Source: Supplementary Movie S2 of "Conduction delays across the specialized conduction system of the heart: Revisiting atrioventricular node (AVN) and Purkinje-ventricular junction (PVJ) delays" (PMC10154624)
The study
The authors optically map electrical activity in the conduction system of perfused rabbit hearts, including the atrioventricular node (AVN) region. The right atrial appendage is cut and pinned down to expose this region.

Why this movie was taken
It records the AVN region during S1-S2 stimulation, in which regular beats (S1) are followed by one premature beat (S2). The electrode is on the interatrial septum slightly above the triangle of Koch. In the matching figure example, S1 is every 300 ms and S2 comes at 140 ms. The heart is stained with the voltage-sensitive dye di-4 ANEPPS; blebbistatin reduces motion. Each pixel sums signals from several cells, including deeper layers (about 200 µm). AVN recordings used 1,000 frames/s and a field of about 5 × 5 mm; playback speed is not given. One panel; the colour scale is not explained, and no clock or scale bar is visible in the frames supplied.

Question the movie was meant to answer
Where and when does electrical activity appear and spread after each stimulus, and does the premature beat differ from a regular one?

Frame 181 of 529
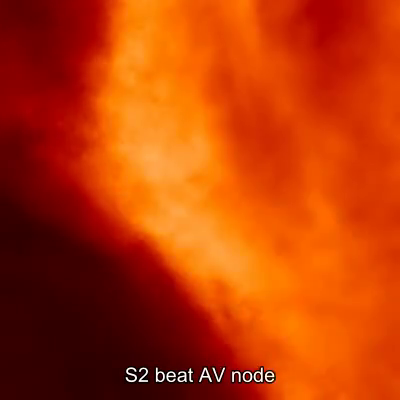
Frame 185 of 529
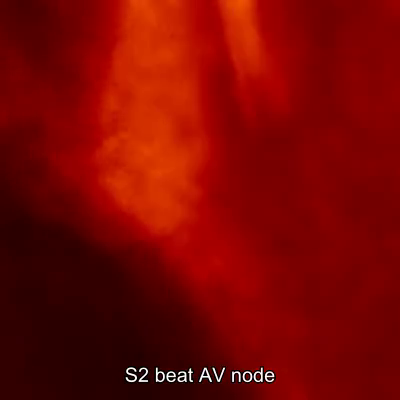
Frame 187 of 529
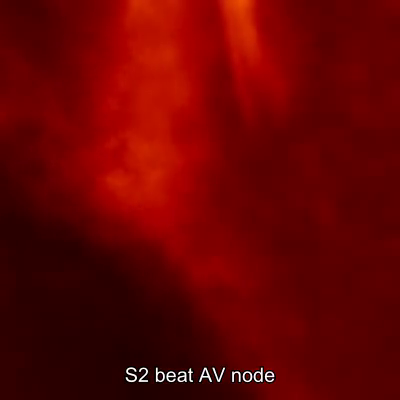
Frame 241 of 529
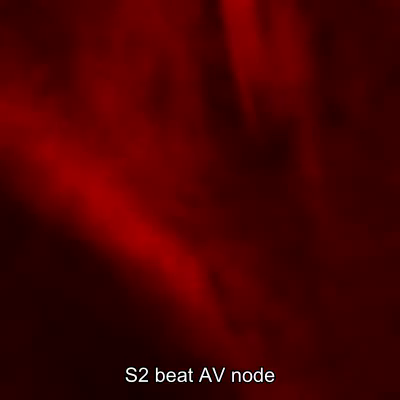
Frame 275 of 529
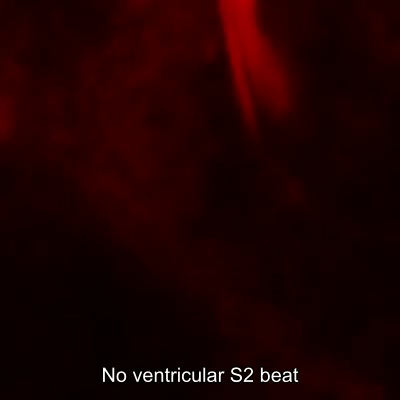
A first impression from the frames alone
S2 loses time in the upper and middle node but loses strength in the final leg. The arrival times in the notes (S1 about 13, 26 and 39 frames after the local atrial peak; S2 about 26, 51 and 67) can be split into legs. S1 takes about 13, 13 and 13 frames; S2 takes about 26, 25 and 16. The proximal and middle legs nearly double, while the last leg is only slightly slower even though the stripe is about half as strong. A regenerative wave failing gradually in the distal node should slow most where it is weakest. Fast but weak arrival would instead fit passive (electrotonic) spread from a wave that has already stopped near the mid-band focus, with the border stripe being its decaying voltage shadow. This would place the block further upstream than the notes assumed. Alternatives are distal cells that are simply better coupled (lower nodal bundle), or peak times blurred by overlapping layers.

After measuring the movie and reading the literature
Premature beat slows early, then weakens near His
In one blocked premature beat in one rabbit heart, most of the extra delay arose entering and crossing the upper node, while the last stretch cost only a few milliseconds more but gave a weaker, drawn-out rise, and the movie cannot decide whether that last rise is a failing wave or a passive echo.

What could not be decided comes first. Whether the last, weak stripe of the premature beat is a failing wave or the passive echo of a wave already stopped needs raw traces or microelectrodes. The movie is one S1 beat and one S2 beat, shown as a smoothed derivative.

The timing is real. After inverting the colours, activity peaks in atrium, upper node, focus and border at frames 19, 32, 45, 58 for S1 and 177, 203, 228, 245 for S2. The legs are about 13, 13, 13 against 25, 25, 17 frames, about milliseconds each. S2 is as strong as S1 or stronger up to the focus, then 0.55-0.9 of S1 at the border depending on baseline, and nearly twice as broad. Upstroke area is too baseline-dependent to use.

The first reader took the quick but weak arrival as a sign of passive spread. Speed alone is no argument: the conducted S1 and sinus beats make the same step in about 13 frames, so a short last leg is normal. Shape is more informative. A passive cable driven by the focus, with plausible optical gain, fails badly for the conducted S1 (rms 17-32) but fits S2 about as closely as background drift (5.6-6.7), although it peaks 6-8 frames too early. A delayed, blurred copy fits S2 somewhat better, but the difference lies within background. An apparent two-step rise, clear in 3 of 12 border blocks, does not survive a surrogate test, and I withdraw it as evidence against the passive reading. I put a failing wave at about 50% and a passive shadow at about 35%.

The Wenckebach movie supports the proximal part only. The blocked beat entered the node later than the first beat in 3 of 3 cycles; the last leg was longer in 2 of 3, and a conducted third beat was just as slow; distal weakening did not repeat.

The source paper reports the pattern itself. Its Figure 1 legend describes a late S2 nodal upstroke that diminishes toward the His bundle and dies there, and its text says the delay is mainly at the atrium-node step. Left over are the near-doubled mid-node time, the broad border rise and the open question of where the wave stops. If it stopped at the focus, block lies upstream of where the authors place it; that is possible here, not shown.

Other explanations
1. Passive (electrotonic) shadow from a wave stopped near the mid-band focus: about 35%. For: low rate, near-doubled width, fit at background level with plausible gain, S1 positive control rejected by the same model. Against: model peak 6-8 frames early; the final step is also present in conducted beats.
2. Layer overlap or light scatter as the main cause: about 10%. For: pixels sum about 200 µm (source Methods) and a scatter term of 0.1-0.25 improves the S2 fits. Against: the main border peak lags the focus by 17 frames.
3. Baseline or display artefact in strength: about 5%. For: the ratio moves with baseline. Against: timing does not, and there is no saturation or frame repeat in the nodal windows.
Better coupled distal cells could accompany any of these and were not tested.

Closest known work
Nearest, opened: PMC10154624, the source. Same protocol and pattern. Left as new: the three-leg timing, a mid-node slowdown nearer twofold than the reported 0.101 to 0.08 mm/ms (1 beat pair), the border width, and an inconclusive passive-model test.
PMC11009421 (opened, selected passages): rabbit microelectrodes show decremental fast-pathway wave fronts at short coupling; about dual-pathway jumps, not the last leg.
PMC4001877 (opened, selected passages): in mutant mice the excess delay arises before the lower node; different species and cause.
PMC3572393, PMC10036810, PMC4224508: title and abstract opening only. Hoffman, Rosenblueth and ref 13 seen only as cited in the source.

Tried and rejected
Two-step S2 border rise: withdrawn, surrogates give it 54% of the time. Upstroke area as action potential size: baseline-dependent. Passive fit with free gain: needs gains of 75-143 with scatter and also fits conducted S1, so not discriminating; replaced by bounded gain. At gain 20 the passive model nears S1 too in one baseline (rms 6.6), so the S1/S2 contrast depends on the gain bound. Peak prominence in the upper node: unreliable. Wenckebach beats as replicate of weakening: not repeated. Automatic atrial detection in Video8 also caught nodal or ventricular bumps, ignored. Eight searches found no closer paper.

